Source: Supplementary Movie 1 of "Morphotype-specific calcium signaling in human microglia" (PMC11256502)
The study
The authors take human cortical tissue removed during tumour or epilepsy surgery, keep it as slices cultured in human cerebrospinal fluid, label microglia with a new ratiometric calcium indicator carried by a lentivirus, and record the cells' ongoing calcium signals with a two-photon microscope.

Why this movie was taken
It is part of the basic description of microglia in these slices, with no stimulus mentioned. The indicator is a fusion of two proteins: CaNeon (green, brighter when calcium rises) and mCyRFP1 (red, the reference fluorophore). The single panel overlays both channels, so a labelled cell looks yellow, orange or green depending on their balance. Each channel is an average intensity projection of 6 images (10-16 µm, 1 µm steps). Frames are 4.57 s apart; the printed clock (min:s) runs from 00:00 to about 15:48. Scale bar 10 µm. The file was matched to this movie by its order and frame timing.

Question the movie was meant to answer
What do the cell body and processes of a human microglial cell do over about 16 min, and does calcium change, where and when?

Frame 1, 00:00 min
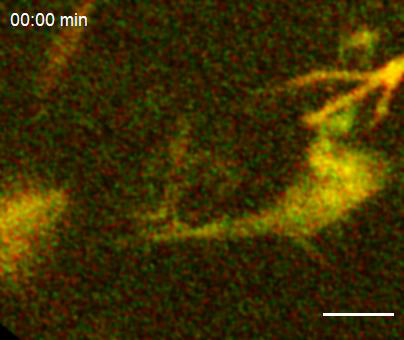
These are human microglia, the brain's resident immune cells, which survey tissue by extending and retracting actin-driven processes from a slower-moving soma. Work in other preparations, mostly mouse, shows that resting microglia have sparse calcium transients, and that ATP or damage can raise calcium through P2Y receptors and release from the endoplasmic reticulum. Here nothing is added, so the recording asks how calcium and shape vary spontaneously in cultured slices. CaNeon reports calcium, and mCyRFP1, fused to it, reports how much indicator is present; a real calcium rise should lift CaNeon alone, whereas movement or thickening should change both together.

At the start, the central microglial cell is polarised: its soma, roughly 15 µm long, tapers into one thick process that runs about as far again and ends in faint, fine branches, while a thinner process leaves the opposite flank. CaNeon and mCyRFP1 are fairly balanced through soma and process, with no obvious calcium hotspot, though one frame cannot set a baseline. A neighbouring cell sends out several slender processes with relatively more mCyRFP1, possibly lower calcium, and part of another labelled cell lies beyond the central cell's process tip. Small CaNeon-rich patches near the slender processes could be local calcium elevations or other structures; only time will tell.

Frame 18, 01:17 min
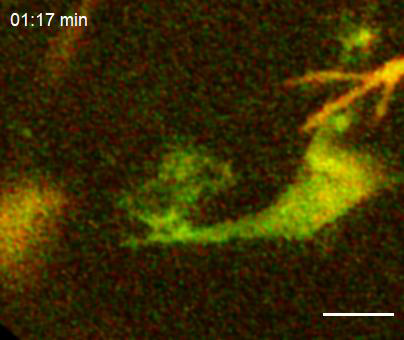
The central microglial cell is raising its calcium without any added stimulus, and it does so in two steps. CaNeon first gains slowly on mCyRFP1 in the far branches of the thick process, from about 00:22, then in the shaft by 00:54-01:03, while the adjoining half of the soma edges up only slightly. At 01:17 branches, shaft and near soma all jump within about one frame, and the opposite end of the soma changes least. The neighbouring cells hold their balance, so this is not a field-wide effect. A slow branch build-up followed by a nearly simultaneous jump suggests a threshold: probably a local cue such as ATP drives IP3 release in the branches until shaft and soma stores join, faster than this sampling resolves. In mouse microglia in vivo, calcium activity arises mostly in processes and tends to stay where it begins (PMC12772526), so recruiting the soma is notable.

The branches now form a broad, lacy arbor. Some were faintly present at the start, so brighter CaNeon partly reveals them, but remodelling probably contributes. The thin process on the opposite flank has disappeared, consistent with retraction.

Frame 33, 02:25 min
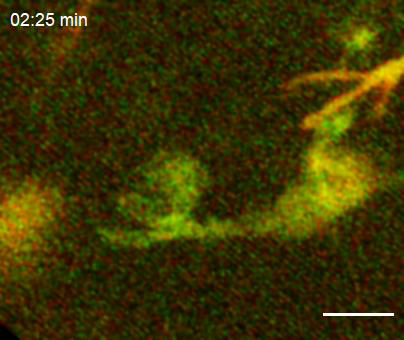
The central microglial cell takes its calcium to two peaks and then lets the soma clear first, while its branches stay CaNeon-rich and keep remodelling. In the near soma and shaft, CaNeon peaks at about 01:26, eases by 01:35, rebounds at 01:48 and then falls; the soma is close to its starting balance by about 02:11, the shaft somewhat later, and the arbor still holds its excess at 02:25. The double peak suggests renewed release before clearance, probably by SERCA and plasma-membrane pumps, wins. The patch beyond the neighbour's slender processes gains CaNeon at 01:22 and loses it after about 01:58, in step with the soma, and a thin thread runs from it toward the neighbour's upper process. It may therefore be an outlying branch of the same cell, or another cell sensing the same cue.

The arbor withdraws its lobe on the soma-facing side, mostly after 02:02, into a compact, rounded mass, while the leading branch extends about 3 µm outward. Growth and retraction side by side suggest local actin control. A short, broadening protrusion from the central soma reaches the neighbour's process tip; the projection cannot show whether the cells touch.

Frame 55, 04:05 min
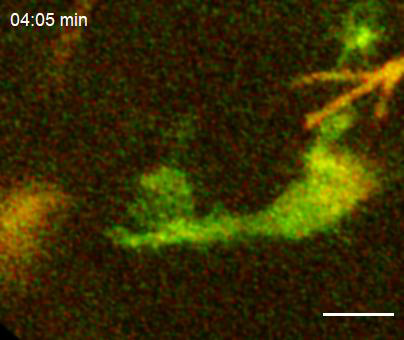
The central microglial cell finishes its first calcium rise and then starts a second, again without added stimulus. CaNeon falls back toward balance with mCyRFP1 in the arbor as well as the soma by about 03:00-03:33, so the branches cleared their calcium too, only later. At 03:38 CaNeon jumps in the rounded arbor mass and in a faint wisp beyond it, the shaft follows by 03:51 and the near soma by 03:56-04:05, while the far end of the soma again changes least. This branch-to-soma order, about two and a half minutes after the first, suggests the far process is the favoured initiation site, probably through renewed local receptor input and refilled endoplasmic reticulum stores.

The neighbour's slender processes stay mCyRFP1-rich, but the patch beyond them brightens at 03:42, between arbor and soma, for the second time alongside the central cell. It could be an out-of-plane branch of that cell, or another cell sensing a shared cue.

The rounded arbor mass shrinks by roughly 2 µm, mostly while calcium is falling. The wisp beyond it gains CaNeon without matching mCyRFP1, so it is probably a fine existing branch revealed by its own calcium rise.

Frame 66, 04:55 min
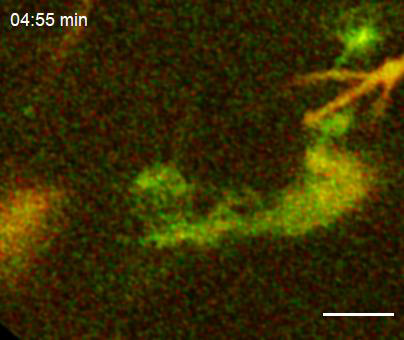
The central microglial cell holds its second calcium rise for most of a minute and only now begins to clear it. In the soma, CaNeon dips at about 04:32, rebounds by 04:46, and at 04:55 falls together with the shaft and arbor toward balance with mCyRFP1, so clearance starts throughout the cell at about the same time. The arbor keeps the larger excess. The dip and rebound again suggest repeated release from the endoplasmic reticulum before pumps outpace it.

The leading branch shortens by about 5 µm, mostly between 04:32 and 04:46, giving up more than its earlier advance. It does so while calcium is still high, so this retraction does not wait for calcium to fall. The rounded mass keeps its distal cap but its connection to the shaft thins, and the wisps beyond it do not consolidate. Meanwhile the shaft puts out a faint, lacy protrusion nearer the soma, clear by 04:55, so the cell is probably redistributing its actin-driven surveillance rather than simply withdrawing.

The patch beyond the neighbour's processes is still CaNeon-rich at 04:55, but the central cell has only just begun to fall, so this does not separate the two signals.

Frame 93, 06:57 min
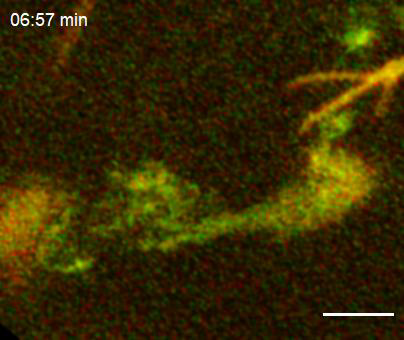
The central microglial cell keeps exploring with its calcium low: CaNeon settles near balance with mCyRFP1 in soma and shaft by about 05:13-05:35, and the arbor loses most of its excess over the same period, so the second rise is cleared throughout the cell. The patch beyond the neighbour drops at about 05:13, some 15 s after the soma, so it has risen and fallen with the central cell again.

From the leading branch a hair-thin process reaches about 14 µm toward the cell beyond, appearing around 05:31-05:35 and clearest at 05:54. That is fast for ordinary branch growth, so it is probably a filopodium-like extension, or one partly moving into the imaged depth. Its link to the branch fades by 06:16. Near the distal remnant, a structure gains both markers from 06:44, with lacy strands along the other cell's edge, and is CaNeon-rich by 06:57. It is therefore partly arriving or growing there, with a local calcium rise, though which cell owns it is unclear.

The arbor spreads into a looser mesh while the newer shaft protrusion fades, so growth does not need a large soma-wide rise. CaNeon gains in the shaft at 06:57, and the patch beyond the neighbour has brightened from about 06:44, so a third rise may be starting.

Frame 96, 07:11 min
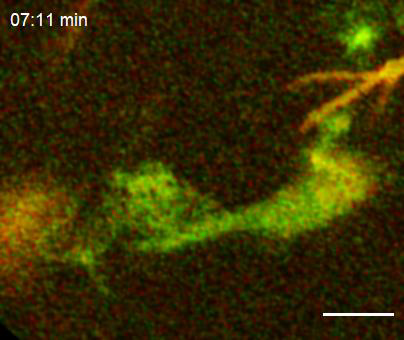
The central microglial cell launches a third unstimulated calcium rise, with branches and shaft again ahead of the soma. CaNeon climbs on mCyRFP1 in the arbor and the shaft together from 06:57, and at 07:11 the shaft and adjoining soma jump, while the far end of the soma changes least. As in the first rise, a gradual build-up in the outer cell precedes an abrupt jump, but here it lasts only about 15 s rather than nearly a minute, as if stores are now recruited more readily. Three onsets roughly three minutes apart suggest a slow recovery step, perhaps store refilling or receptor resensitisation.

The short protrusion toward the neighbour also gains CaNeon by 07:11, supporting its origin from the central soma. The patch beyond the neighbour has been brightening since about 06:44 and is high by 07:02, so it leads the soma by several frames. Its third rise alongside the cell favours a connected outlying branch or a shared cue. The structure at the other cell's edge stays CaNeon-rich and extends a strand of about 5 µm.

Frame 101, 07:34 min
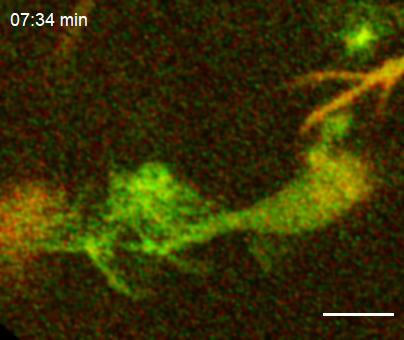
The central microglial cell sustains its third calcium rise in soma and branches while the branches sprout. In the near soma, CaNeon stays well above its resting balance with mCyRFP1 from 07:11 and is highest at 07:24-07:29; it slips at 07:34 but only part of the way back. The shaft peaks over the same period, and the arbor remains CaNeon-rich. Calcium has therefore not cleared from the soma, and the slip resembles the dips within the first two rises, probably reflecting fluctuating store release.

The strand at the other cell's edge lengthens by about 4 µm and thickens in both signals, mostly by 07:29, and a second strand runs from its base toward that cell. Fast tip growth fits actin-driven filopodia, though movement in depth could contribute. A mesh now appears to link this base to the arbor, and the base is CaNeon-rich along with it, so it is probably part of the central cell.

From 07:20, faint protrusions also emerge along the leading branch and beneath the soma-shaft junction, so sprouting proceeds while calcium is high in both branches and soma.

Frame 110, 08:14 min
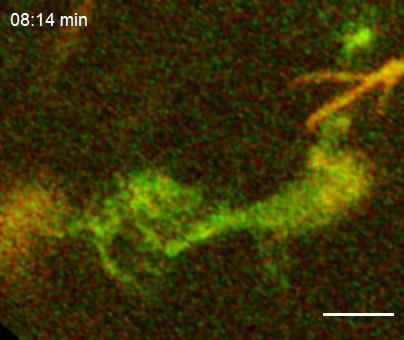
The central microglial cell keeps its third calcium rise going for more than a minute before it wanes, while it reshapes the arbor. In the near soma, CaNeon rebounds at 07:43-07:50 and then drifts down unevenly; in the arbor it holds until about 08:05 and falls by 08:10-08:14. Neither has returned to its resting balance with mCyRFP1, so branches and soma are waning together, probably as release weakens and pumps gain.

The strand's base joins the arbor through a distinct bridge from 07:43, which strengthens the view that both belong to the central cell. By 08:14 this base has moved about 2-3 µm toward the arbor and the strand has bent, as if the linking branch were contracting, while the leading branch has lost roughly 3 µm at its tip.

Beneath the soma-shaft junction, a lacy protrusion spreads to about 6 µm by 07:52, then mostly fades, leaving thin wisps. Such brief sprouting fits local actin probing. The patch beyond the neighbour stays CaNeon-rich throughout, as the central cell does.

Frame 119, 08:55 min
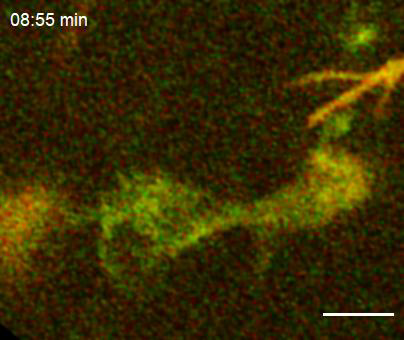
The central microglial cell gives its near soma one more brief calcium surge, at about 08:19, then clears the third rise and settles into another quiet phase. CaNeon in the near soma recovers almost to its earlier peak at 08:19, then falls steeply by 08:28; shaft and arbor decline over the same half-minute and all are near their resting balance with mCyRFP1 by 08:55. Because of this last surge, the soma clears at least as late as the branches. The patch beyond the neighbour drops at 08:23-08:37, with the soma, so for a third time it has risen and fallen alongside the central cell.

At lower calcium, the cell draws its distal arbor inward. The strand's base moves another 1-2 µm toward the arbor, its link to the other cell thins to a faint thread, and the strand loses about 3 µm at its tip, mostly after 08:42. The strand fades in both signals, so thinning or movement in depth contributes as well. The wisps beneath the soma-shaft junction gather into one thin strand several micrometres long.

The protrusion toward the neighbour rounds into a bulb on a narrow neck and stays slightly more CaNeon-rich than the soma, perhaps a partly separate calcium compartment.

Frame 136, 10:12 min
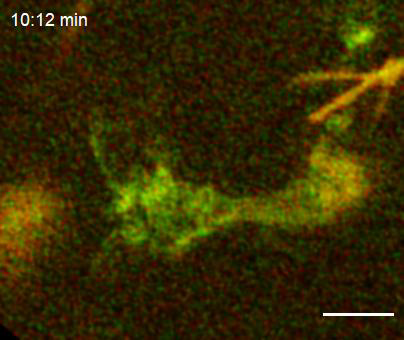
The central microglial cell raises calcium again in its branches, and for most of a minute the signal stays largely outside the soma. CaNeon steps up on mCyRFP1 across the arbor at about 09:22-09:27 and holds a plateau to 10:12, well below the level of a full rise. The shaft gains more slowly and the near soma only slightly, after about 09:49, while the far soma does not change. Compaction may concentrate the indicator but should not shift the balance, so a real, modest rise is likely. It suggests release or entry below the threshold for recruiting the soma, or stores not yet refilled.

Meanwhile, the cell redirects its surveillance. The thread to the other cell is lost by about 09:22, the distal edge draws in roughly 2 µm, and mesh fills the gap between strand and leading branch. A hair-thin process shows faintly from the arbor's distal corner by 09:22-09:27, as the branch rise begins, and reaches about 9 µm by 10:12, probably a filopodium, while the old strand thins and fades. Beneath the soma-shaft junction, a kinked strand flares to several micrometres at 09:27 and is mostly gone within 10 s, a brief probe. The bulb near the neighbour shrinks and dims.

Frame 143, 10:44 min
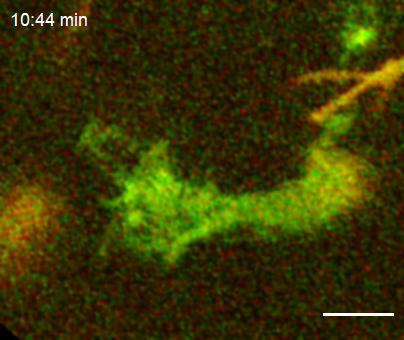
The central microglial cell turns its modest branch signal into a fourth cell-wide calcium rise, again without added stimulus. In the arbor and shaft, CaNeon holds its raised plateau over mCyRFP1 from 10:12 to about 10:30, while the near soma creeps upward from 10:17; then arbor and shaft surge at 10:40 and the soma follows by 10:44, with the far soma changing least. A sustained plateau that slowly gains the soma before an abrupt surge supports a recruitment threshold, perhaps IP3 receptors becoming responsive as stores refill. This rise comes about 3.5 minutes after the third, so the slow rhythm persists.

The hair-thin process thins around 10:21, then ends in a lacy loop about 5 µm across by 10:40, before the soma-wide peak; its tip is probably branching, though brighter CaNeon helps reveal it. The adjacent arbor lobe also extends about 2 µm from 10:21.

The bulb near the neighbour regains CaNeon with the surge. The patch beyond the neighbour jumps at 10:26, about 15 s before the soma, its fourth rise alongside the central cell. That early lead fits either an outlying branch that fires first or a shared cue.

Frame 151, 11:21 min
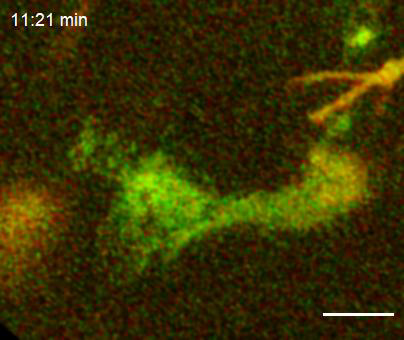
The central microglial cell sustains its fourth calcium rise in soma and branches alike, then begins to clear it. In the near soma, CaNeon reaches its highest balance over mCyRFP1 at about 10:53 and fluctuates on a plateau until 11:16; the shaft and arbor plateau through 11:07-11:16, and all ease by 11:21, with the arbor keeping the largest excess. The plateau lasts somewhat less than the third rise. Its fluctuations resemble those in earlier rises and suggest repeated release from the endoplasmic reticulum.

The arbor remodels during the rise. Its lacy loop shifts about 2 µm toward the other cell by 11:07, then breaks into faint fragments. The old strand's remnant briefly swells at its tip at 10:58, then dissolves into mesh. After 11:07 the lobe beside the loop draws in by 1-2 µm, while the leading branch loses its distinct tip among spreading wisps. Falling CaNeon may hide fine branches, so not all this loss need be retraction. The bulb near the neighbour shrinks, and the patch beyond the neighbour stays CaNeon-rich.

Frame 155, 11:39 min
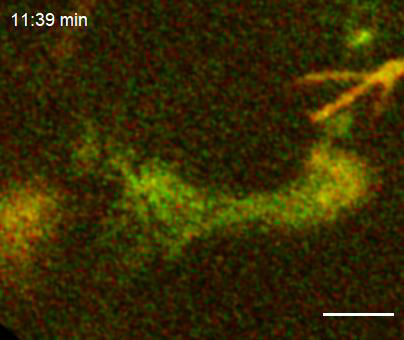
The central microglial cell clears its soma and branches together, bringing the fourth calcium rise toward its end. CaNeon falls toward balance with mCyRFP1 in arbor, shaft and near soma between 11:25 and 11:39, with no clear lag between them, which suggests that release stops throughout the cell and pumps then take over everywhere. The first rise, when the branches stayed high after the soma, is so far the exception. The patch beyond the neighbour dims by 11:39, a few seconds after the soma, and so completes a fourth rise and fall beside the central cell.

The fine mesh between arbor and leading branch fades almost to background, and the loop's remnants lose their CaNeon excess. Lower calcium alone could hide such thin branches, so retraction is unproven. A strand about 5 µm long, hinted at by 11:25, stands out from the arbor's distal corner toward those remnants at 11:39, suggesting that a connection persists. The bulb remains.

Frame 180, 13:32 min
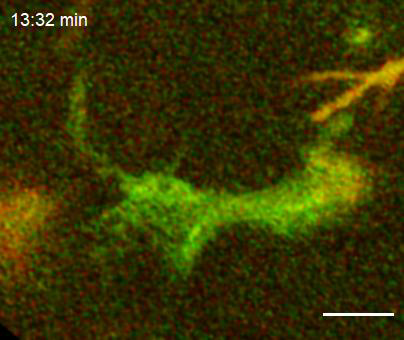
The central microglial cell rests for about a minute, then launches its fifth calcium rise, again without added stimulus. CaNeon returns to its resting balance in the arbor by 11:57. A modest excess builds from about 12:46, clearer by 13:05-13:14, in arbor and shaft and, more weakly, in the near soma. Arbor and shaft then surge at 13:23, the near soma follows at 13:28-13:32, and the far soma changes least. A weak build-up before a fast branch-to-soma surge again fits a recruitment threshold. At about 2.8 minutes after the fourth, the rise keeps the slow rhythm.

During the quiet phase, the cell extends a slender process from the arbor's distal corner. It curves past the loop's remnants by 12:33, then its tip advances about 5 µm more, mostly after 12:56. Those remnants were therefore probably a persisting branch, and most of this growth preceded the surge, so actin-driven extension did not need high soma calcium.

The leading branch re-forms as a stout prong from 13:23, and the neck toward the neighbour broadens; brighter CaNeon helps reveal both. The patch beyond the neighbour, which led the soma last time, has not yet surged at 13:32.

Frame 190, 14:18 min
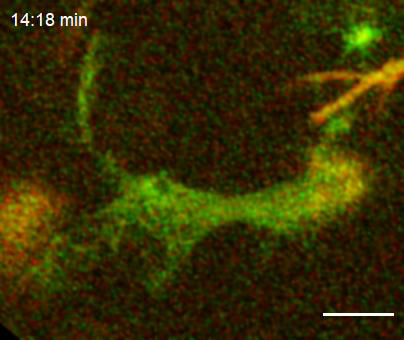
The central microglial cell holds its fifth calcium rise on a plateau while its arbor reaches outward on several fronts. In the near soma, shaft and arbor, CaNeon stays far above its resting balance with mCyRFP1 through 14:08, fluctuating from frame to frame, and slips at 14:13-14:18 without nearing that balance. Release, probably from the endoplasmic reticulum, therefore still matches clearance for most of this interval.

The slender process advances steadily by about 5 µm, at some 7 µm/min. Its growth began before the surge and continues through the plateau, so actin-driven extension here seems not to depend on the soma's calcium level. The leading branch also pushes out by a few µm, thinning as it goes, while the web between it and the arbor opens into a cleft by 14:04. From 13:55 lacy strands appear along the other cell's lower edge, probably new arbor branches, though their links are patchy.

The patch beyond the neighbour brightens from 13:41, about 15-20 s after the soma, and sprouts short, fine spikes by 14:18. It has now joined all five rises, sometimes leading and sometimes following, which favours an outlying branch or a cell sharing the same cue.

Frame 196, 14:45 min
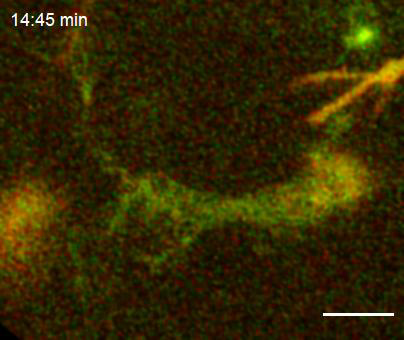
The central microglial cell clears its fifth calcium rise while its outer branches thin and withdraw. CaNeon strengthens once more through shaft, arbor and near soma at 14:22, perhaps a last release, then falls steadily toward balance with mCyRFP1. The arbor declines over the same period, keeping only a modest excess by 14:45, so branches and soma again clear nearly together.

The leading branch narrows to a thin strand by 14:40 and its tip draws back about 3 µm, while the web beside it opens into separate threads. The slender process stops its steady advance. Its stretch near the arbor fades from 14:36, leaving a brighter isolated segment that forks at its far end by 14:45, probably into fine terminal branches. Thinning during falling calcium leaves room for some link between calcium and extension, though dimming CaNeon and movement in depth could hide a persisting connection.

The patch beyond the neighbour loses most of its spikes but stays CaNeon-rich after the central soma falls. It started this rise late and now outlasts it, so here the two signals part, unlike in the first four rises.

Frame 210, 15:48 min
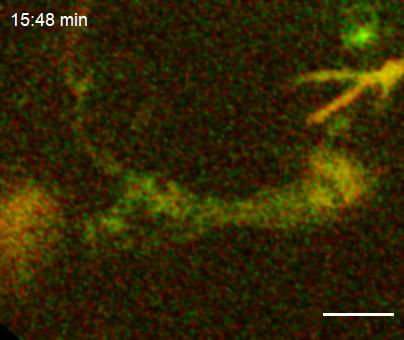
The central microglial cell ends the recording in a quiet calcium phase, still reshaping its arbor, while its neighbour raises calcium for the first time. From 15:21 CaNeon gains by roughly a third on unchanged mCyRFP1 in the neighbour's upper slender process and its branch base, and stays up to the end; the lower process does not change. The rise is therefore confined to part of that cell, and it comes with the central cell at rest, so no shared pulse is evident. In the central cell, CaNeon stays near its resting balance in soma and shaft, leaving a modest patchy excess in the arbor. No sixth rise appears, but at just over two minutes after the fifth this does not break the rhythm.

The leading branch withdraws into the arbor by about 15:17. Meanwhile, strands nearer the other cell join the arbor; their lower tip draws up 3-4 µm as they gather into a compact, lobed branch by 15:48, probably by actin remodelling and local contraction. The slender process regains a visible link at 15:17 without a calcium surge, so its earlier thinning was probably partly fading or movement in depth.

The patch beyond the neighbour stays CaNeon-rich. Across the movie, soma calcium pulses while branches remodel almost continuously.

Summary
The central human microglial cell combines a nearly stationary soma with a restless arbor of fine branches, probably actin-driven. Without added stimulus, its calcium rises five times, seen as CaNeon gaining on mCyRFP1 in arbor, shaft and near soma; the soma joins at about 01:17, 03:56, 07:11, 10:40-10:44 and 13:28. Branches, usually with the shaft, gain first, and the soma joins in a fast step. Each rise holds a fluctuating soma plateau of roughly 40-75 s, and branches and soma then clear nearly together, except after the first rise, when the branches stay high about half a minute longer. Probably local receptor input triggers release from endoplasmic reticulum stores, and pumps then clear it; the movie shows none of these molecules directly.

The arbor remodels throughout. A rounded lobe forms by 02:25, a hair-thin process reaches toward the other cell at 05:35-05:54, a strand grows around 07:34 and fades by 10:12, and a slender process extends from about 12:33 to 14:18. At 15:48 the soma is quiet while the arbor gathers into lobed branches. The neighbour's slender processes stay mCyRFP1-rich and do not pulse with the cell, but from 15:21 one of them, with its base, raises calcium alone.

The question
Yes, calcium changes. The movie answers clearly that one cell has repeated spontaneous rises in which the displayed CaNeon-to-mCyRFP1 balance nearly doubles in arbor and shaft, rises by half or more in the near soma, and changes by only 10-20% in the far soma. The clearest frames are 01:12-01:26, 03:38-04:05, 07:06-07:15 and 13:19-13:32, set against quiet phases at 03:30, 08:55, 11:57 and 15:17. The neighbour and the other cell hold their balance through all five, so the rises are not an imaging effect. Branches extend and retract by several micrometres, while the soma keeps its place and broad shape.

It answers only partly how calcium relates to movement: growth occurs at low and high calcium, and a branch retracts during the second plateau. In awake mice under anaesthesia or seizure, process extension went with process calcium (PMC7402678), but whole-soma calcium does not predict growth here. Thin branches are hard to judge because CaNeon brightness and depth alter their visibility. One cell, without a calibrated ratio, cannot establish typical behaviour; slicing and culture raise microglial resting calcium in mouse (PMC5519759), so this activity may not reflect intact brain.

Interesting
First, the five rises come roughly 2.5-3.5 minutes apart, suggesting a slow recovery step such as store refilling. The recurrence is clear, but a rhythm is only moderately supported by four intervals. Longer ratio recordings, with SERCA or P2Y blockers, would test it.

Second, the branches often hold a modest rise before the soma surges: about 55 s before the first, 75 s before the fourth (09:22-10:40) and some 40 s before the fifth. This suggests a recruitment threshold. I am fairly sure of the two-step shape and unsure of the threshold. Graded ATP uncaging on single branches, with IP3 receptors blocked or intact, would test it.

Third, the patch beyond the neighbour rises with all five events, within about 20 s, leading the soma in the second, third and fourth and lagging in the fifth. It falls with the soma four times and outlasts it after the fifth. A thin thread runs from it to the neighbour's upper process, where the path is hidden. It is probably an outlying branch of the central cell or a cell sharing its cue; a few cycles of similar period could also align partly by chance. Deeper stacks to trace the thread, and ablation or uncaging on the patch, would decide.

